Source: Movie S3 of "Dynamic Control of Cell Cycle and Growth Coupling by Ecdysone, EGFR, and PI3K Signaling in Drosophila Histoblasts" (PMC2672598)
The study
Histoblasts are the progenitors of the adult abdominal epidermis. They sit in small nests among larger larval epidermal cells. The authors combine live imaging of pupae with genetic manipulation to ask which signals act on histoblast growth and division at different stages.

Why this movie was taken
It tests EGFR signalling early after puparium formation (APF). One nest expresses a dominant-negative EGFR (UAS-DER-DN) and UAS-GFP under the permanent histoblast driver Esg-Gal4. Green is GFP in the driver-expressing cells; surrounding larval cells have no marker of their own, and there is no control nest in view. The thin green lines are not identified. Single panel, confocal, 63 frames; the printed clock runs from 0 to 620 min, about 10 min per frame. The caption gives 1–8 h APF, shorter than the clock, so exact age is unsure. The caption says ventral nest, but a figure legend citing this movie says dorsal. No scale bar.

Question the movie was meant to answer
What do histoblasts with EGFR signalling inhibited do during this period, in cell number, size and timing of any divisions?

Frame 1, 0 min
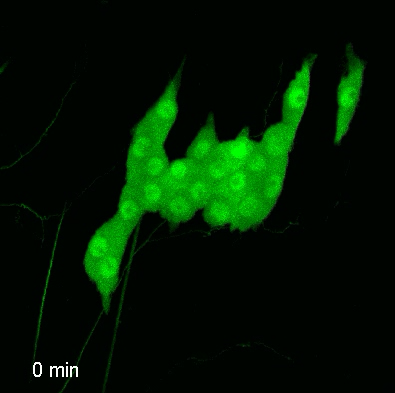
The nest is at rest at the start of the movie: about 20 histoblasts, all apparently in interphase, form a thin sheet embedded in larval epidermis. GFP fills each cell and is enriched in the nucleus, usually leaving a darker centre, probably the nucleolus. I see no clear mitotic figure; one very bright cell at the nest edge could be thicker or expressing more GFP. Broad cytoplasm surrounds the nuclei, as expected of cells that have grown without dividing. Peripheral cells taper into points, probably wedged between the unmarked larval cells, and one spindle-shaped cell lies apart from the rest.

From other work, histoblasts grow through larval life while arrested in G2. After puparium formation, the ecdysone pulse raises the Cdc25 phosphatase String, releasing Cdk1 and starting rapid divisions with little growth, so daughters shrink. Later, cycles slow, growth resumes and histoblasts replace the dying larval cells.

Dominant-negative EGFR blocks signalling through Ras/MAPK in these cells. The movie asks whether they can still leave arrest, cycle repeatedly and survive. Failure would keep cells few and large; normal early cycling would yield many smaller ones. Without a control nest, timing defects can only be judged against published behaviour, and this frame alone shows no defect.

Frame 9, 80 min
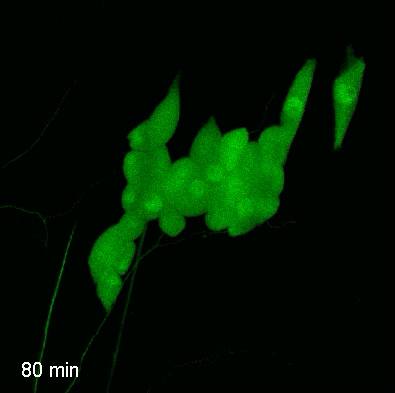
The nest is leaving its G2 arrest, and most of its cells enter mitosis almost together. Nuclei stay distinct for about 50 min. By 70 min many along one arm and the nest margin have lost their GFP contrast, and by 80 min most of the sheet has followed. The likely cause is nuclear envelope breakdown, which lets nuclear GFP mix with cytoplasm. Defocus is unlikely, because a few central nuclei, the cell at one tip and the detached cell still show theirs.

The cells also round up, turning the smooth nest outline into lobes with clefts. Small, faint nuclei at the edge of the first arm, and a new boundary across it, suggest the first daughters are forming, though I cannot count them reliably yet.

String-driven Cdk1 activation probably underlies this wave. If the dominant-negative is effective, strong EGFR signalling is not needed for mitotic entry; whether cells complete division and cycle again remains open. Cells keep their GFP without fragmenting, so nothing suggests death.

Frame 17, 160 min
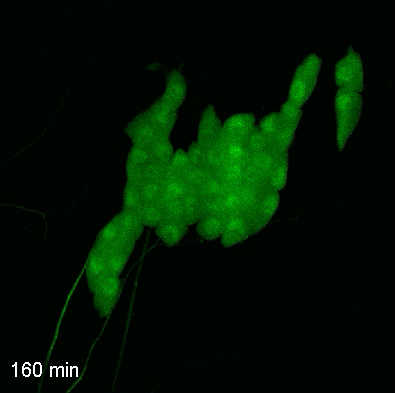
The histoblasts finish their first division and return to interphase together. By 110 min, many small GFP-enriched nuclei replace the uniform sheet, confirming that the earlier loss of contrast was mitosis. The nest now holds roughly 40 nuclei (overlap limits the count), about double the start, within a projected area only about a fifth larger. Daughters are therefore clearly smaller: the large G2 cells have been partitioned, and flattening or slight growth could explain the modest widening.

The tip cell of one arm loses its nuclear contrast by 90 min and is two cells by 110. The detached cell follows later, losing contrast by 110 and splitting by 130. As it has no visible contact with the nest, a systemic cue such as ecdysone, read at its own pace, probably triggers it. Daughters then flatten and rejoin, smoothing the nest's outline.

If the dominant-negative is effective, strong EGFR signalling is dispensable for completing mitosis and cytokinesis. I see no second wave yet and no clear cell loss; general dimming may be flattening or bleaching.

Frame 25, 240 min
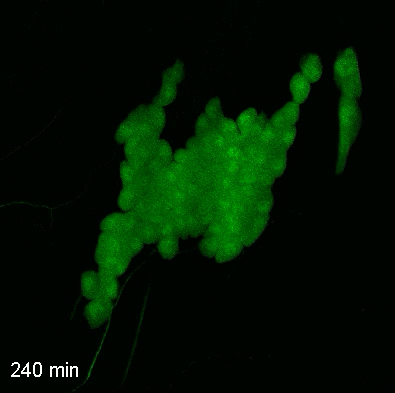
The histoblasts go through a second, nearly synchronous mitotic wave, so they have not merely spent their larval G2 arrest in one division. Nuclei stay distinct until about 190 min, when the first marginal cells round up. By 210 min GFP is uniform across much of the sheet, and by 230–240 min smaller rounded lobes crowd the nest margin and faint small nuclei begin to reappear. At the tip of one arm, a spindle-shaped daughter of the first division still has one nucleus at 210 min and is two round cells by 230. Overlap prevents a full count.

The waves are about 130 min apart, in a nest of similar area, so this is again cleavage with little growth. Cells must have replicated DNA in between, probably after a very short G1 using stored cyclins. If the dominant-negative is effective, this rapid cycling does not need strong EGFR signalling.

The detached pair keeps its nuclei and has not visibly redivided, consistent with its earlier lag. I see no clear death.

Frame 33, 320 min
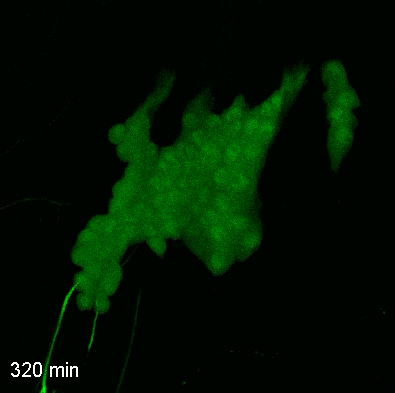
The histoblasts complete their second division, return to interphase, and a third round of mitosis starts in part of the nest. Through 250–290 min many small GFP-enriched nuclei reappear across the sheet, and the two round cells at one arm tip flatten into a tapered strand. By 310–320 min, cells in the arm nearest the thin lines and along the adjoining margin round up into small lobes and lose nuclear contrast, while nuclei across the rest of the nest stay distinct. This is about 110 min after the second wave, so the cycle remains fast.

The detached pair rounds up by 270 min, becomes four cells by 280, then flattens back together. It redivides about 150 min after its first division, so its lag has grown but its programme is the same.

If the dominant-negative is effective, repeated cleavage does not depend on strong EGFR signalling. I see no clear death; the fading upper tips are probably leaving focus.

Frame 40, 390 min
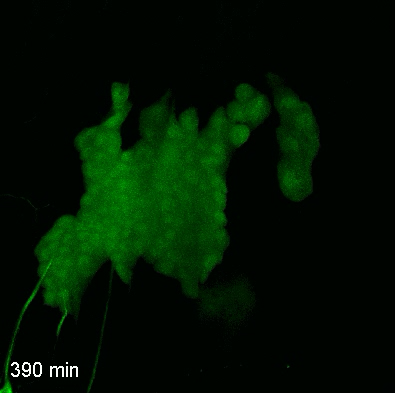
The histoblasts carry the third mitotic round across the nest, less synchronously than before. The arm nearest the thin lines, which entered first, shows many small nuclei again by 340–360 min, just as cells on the opposite margin round up. That margin becomes a row of small lobes by 360–380 min. Last, cells of the arm beside the detached group round up, forming a cluster of separate balls by 390 min. The same arm led and the same tip trailed in the first two rounds, by about 30 min; the gap is now about 80 min, so small differences in cycle length probably accumulate with each round.

The nest's projected area widens by about a quarter up to 370 min, then partly shrinks back. It also starts to shift quickly, so tilting or stretching of the moving body wall could explain this better than growth; wild-type nests also move strongly from about 4 h after puparium formation [PMC8967408]. Cells keep getting smaller, though the blurred centre prevents a count. If the dominant-negative is effective, a third rapid division also proceeds without strong EGFR signalling.

The detached group keeps four distinct, larger nuclei and spreads wider without visibly redividing, about 110 min after its second division, so it remains behind. The arm tips that had faded are visible again, supporting defocus over death. A faint patch newly visible beside the nest is unidentified.

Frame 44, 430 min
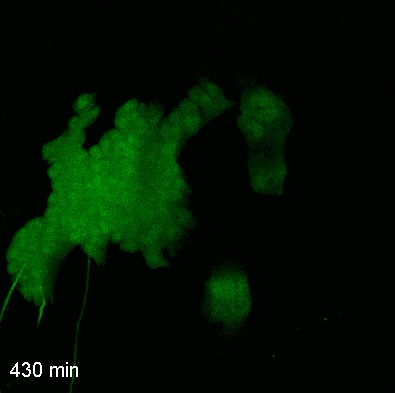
The histoblasts bring the third mitotic round to its last cells. Beside the detached group, the rounded cells remain separate balls at 400 min, then flatten and rejoin into a tapered strand by 410–430 min. At the tip of the opposite arm, a strand last seen to divide at 220–230 min breaks into several small round lobes at 400–410 min. Cells in the adjoining cleft round up at 410–420 min. These are most likely late third divisions, 160–180 min after the second, rather than a new round led by the cells that went first. The arm nearest the thin lines led the third round and shows small interphase nuclei, with no clear fourth mitosis. If the dominant-negative is effective, EGFR inhibition has not kept even the slowest cells of the nest from a third division. I see no clear death.

The nest's projected area drops by nearly a fifth while it shifts quickly, probably because the body wall tilts or contracts; this is too fast for tissue loss without visible debris.

The detached group spreads and turns angular but still has four nuclei about 150 min after its second division, so its cycle has lengthened or stopped.

The patch beside the nest brightens, but holds position while the nest shifts away, so it is probably separate tissue coming into focus rather than histoblasts leaving the nest.

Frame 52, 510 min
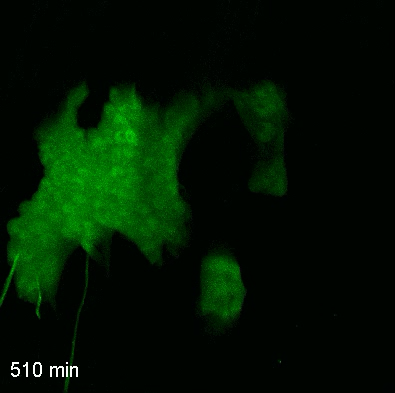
The histoblasts end the third mitotic round and settle into interphase. The lobed margins beside the detached group and at the opposite tip smooth out by 480–510 min, as rounded cells flatten and rejoin, and small GFP-enriched nuclei become discernible across the sheet. The spacing of visible nuclei, already much tighter than after the second round, no longer changes clearly, so there is no sign of another doubling; overlap makes this a weak test. Wild-type nests also make about three such divisions before pausing [PMC8967408].

A few cells still round, as at the base of the arm beside the detached group at 470–480 min, and lobes form along the arm nearest the thin lines at 500–510 min. They could be laggards or isolated further mitoses, but I see no clear daughters. From 460 min a few cells in one lobe brighten, and by 510 two show bright rings around dark centres, probably nuclei with nucleoli; I see no fragmentation to suggest death.

The nest's projected area changes little, giving no sign of growth yet. Its arm thins into a faint strand that appears to reach the detached group by 510 min, perhaps making contact. That group keeps its four nuclei: its far cell brightens at 470 min but still has a single nucleus afterwards, so it has not divided.

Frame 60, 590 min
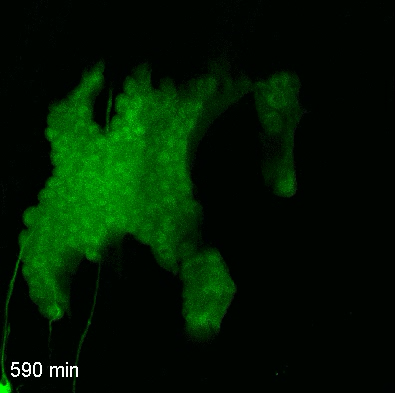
The histoblasts remain a sheet of very small cells, mostly in interphase, with no nest-wide mitotic wave. Small nuclei stay discernible through most of the interval, and although round cells stud the outer margin and the arms around the cleft by 590 min, many of these still show nuclei, so they are probably small interphase cells bulging at the edge. The arm nearest the thin lines loses its nuclear contrast at 510–540 min and regains it by 560. That is about 200 min after its third division, so a local, late mitosis is possible, but the arm is also coming back into focus and its nuclei do not become visibly denser.

Rapid cycling has therefore stopped or slowed greatly. Wild-type nests likewise pause after about three divisions, with many cells held in G2 [PMC8967408], so this need not reflect EGFR inhibition. The nest's projected area rises by about 15%, which flattening or refocusing could explain as well as growth. I see no clear death.

The detached group keeps four larger nuclei. Its far cell narrows and brightens at the tip from 560 min without dividing. The faint strand to the nest persists, supporting contact.

The unidentified patch shifts abruptly at 580 min and then abuts the nest; tissue movement could explain this better than histoblast migration. One thin line leads to a bright body now in view, so it may be a neurite.

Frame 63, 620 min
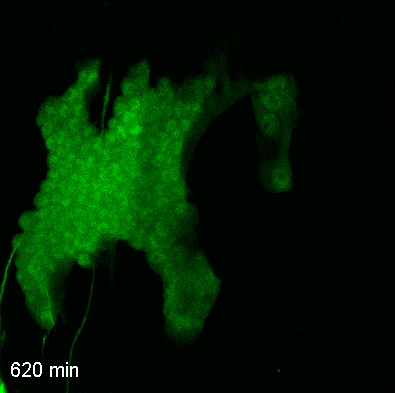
The histoblasts end the movie as a sheet of many very small cells, mostly in interphase, with no new division wave. The scalloped margin keeps the same outline through 620 min, and several of its cells show nuclei with dark centres, as expected of small interphase cells bulging at the edge. Nuclear spacing matches that seen since about 450 min, so I see no sign of a further doubling.

The far cell of the detached group shows a single clear nucleus with a dark centre. With the three nuclei at the other end, that makes four, the number present since 280 min: this lineage has divided twice and then gone about 340 min without a third division. It remains joined to the nest by the faint strand. The unidentified patch now looks continuous with the nest, though overlap could explain this.

Overall, three rounds have raised cell number and shrunk cells within a projected area that grew by only about half, without clear death; a fourth round is not supported, although isolated late divisions cannot be excluded. If the dominant-negative is effective, strong EGFR signalling is not required for this early cleavage; subtle delays cannot be excluded without a control nest.

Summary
Histoblasts spend larval life growing in G2, storing material for later divisions. From other work, the ecdysone pulse then raises String, which releases Cdk1 and starts rapid division without growth [PMC4538364].

About 20 large interphase cells form this nest at 0 min. They enter mitosis at 60–90 min and become roughly 40 smaller cells by 110–160 min. A second wave runs at about 190–240 min. A third starts in the arm nearest the thin lines at 300–320 min, crosses to the opposite margin by 350–380 min and ends at the two far tips by about 390–430 min. No nest-wide wave follows. Nuclear spacing stays about constant from 450 min, although a few cells still round locally.

By 620 min the sheet contains many very small cells. Its projected area has swung with tissue movement and ends about half larger than at the start, far less than the increase in cell number. I saw no clear death. One detached cell divides only twice and ends as four cells with larger nuclei.

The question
Histoblasts expressing dominant-negative EGFR leave G2 arrest, divide three times and shrink, without visible loss. The key frames are 60–110 min for the first division, 190–240 min for the second and 300–430 min for the third. The leading arm starts its rounds about 130 and 110 min apart; the trailing tips take about 135 min, then 160–180 min.

This matches published wild-type behaviour: about three early divisions with a cycle of about 2.7 h, then a pause [PMC8967408]. Wild-type neighbours in a companion movie of the study (Movie S4) also make three rounds, about 125–140 min apart. I see no gross delay, but that is a different nest and the ages are not matched.

If the transgene blocks EGFR effectively, strong signalling is dispensable for this phase. EGFR is reported to coordinate growth with division in the later, slower phase [PMC4538364], which this movie does not reach clearly. Without a control nest or a pathway readout, small delays or residual signalling remain possible, and exact late cell counts are not available.

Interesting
1. The detached cell divides late (110–130 min, then 270–280 min) and then stays at four cells for about 340 min, while the nest reaches a third round. Nest contact may help sustain fast cycling, or this cell may have started with different stores or String levels. Outlying cells also lag in the study's control nest (Movie S1), so the lag itself need not come from EGFR inhibition. I am confident of the timing but not its cause. Ablating neighbours to isolate nest cells, with FUCCI and a String reporter, would test this.

2. The order of division is kept while synchrony is lost. The same arm leads every round and the same tips trail, by about 30 min in the first two rounds and 80–100 min in the third. Inherited differences in cycle length or a positional signal could produce this. In Movie S1 the first division also spreads from one side of a control nest to the other, so the stagger is probably normal. Tracking lineages with a histone marker would show whether timing follows ancestry or position.

3. A strand links the nest to the detached group from about 510 min, and a marked patch looks continuous with the nest by 620 min. Separate histoblast groups may be joining, but overlap is possible and the patch's identity is unknown. Optical sections with membrane and junction markers, plus clonal labelling, would decide.

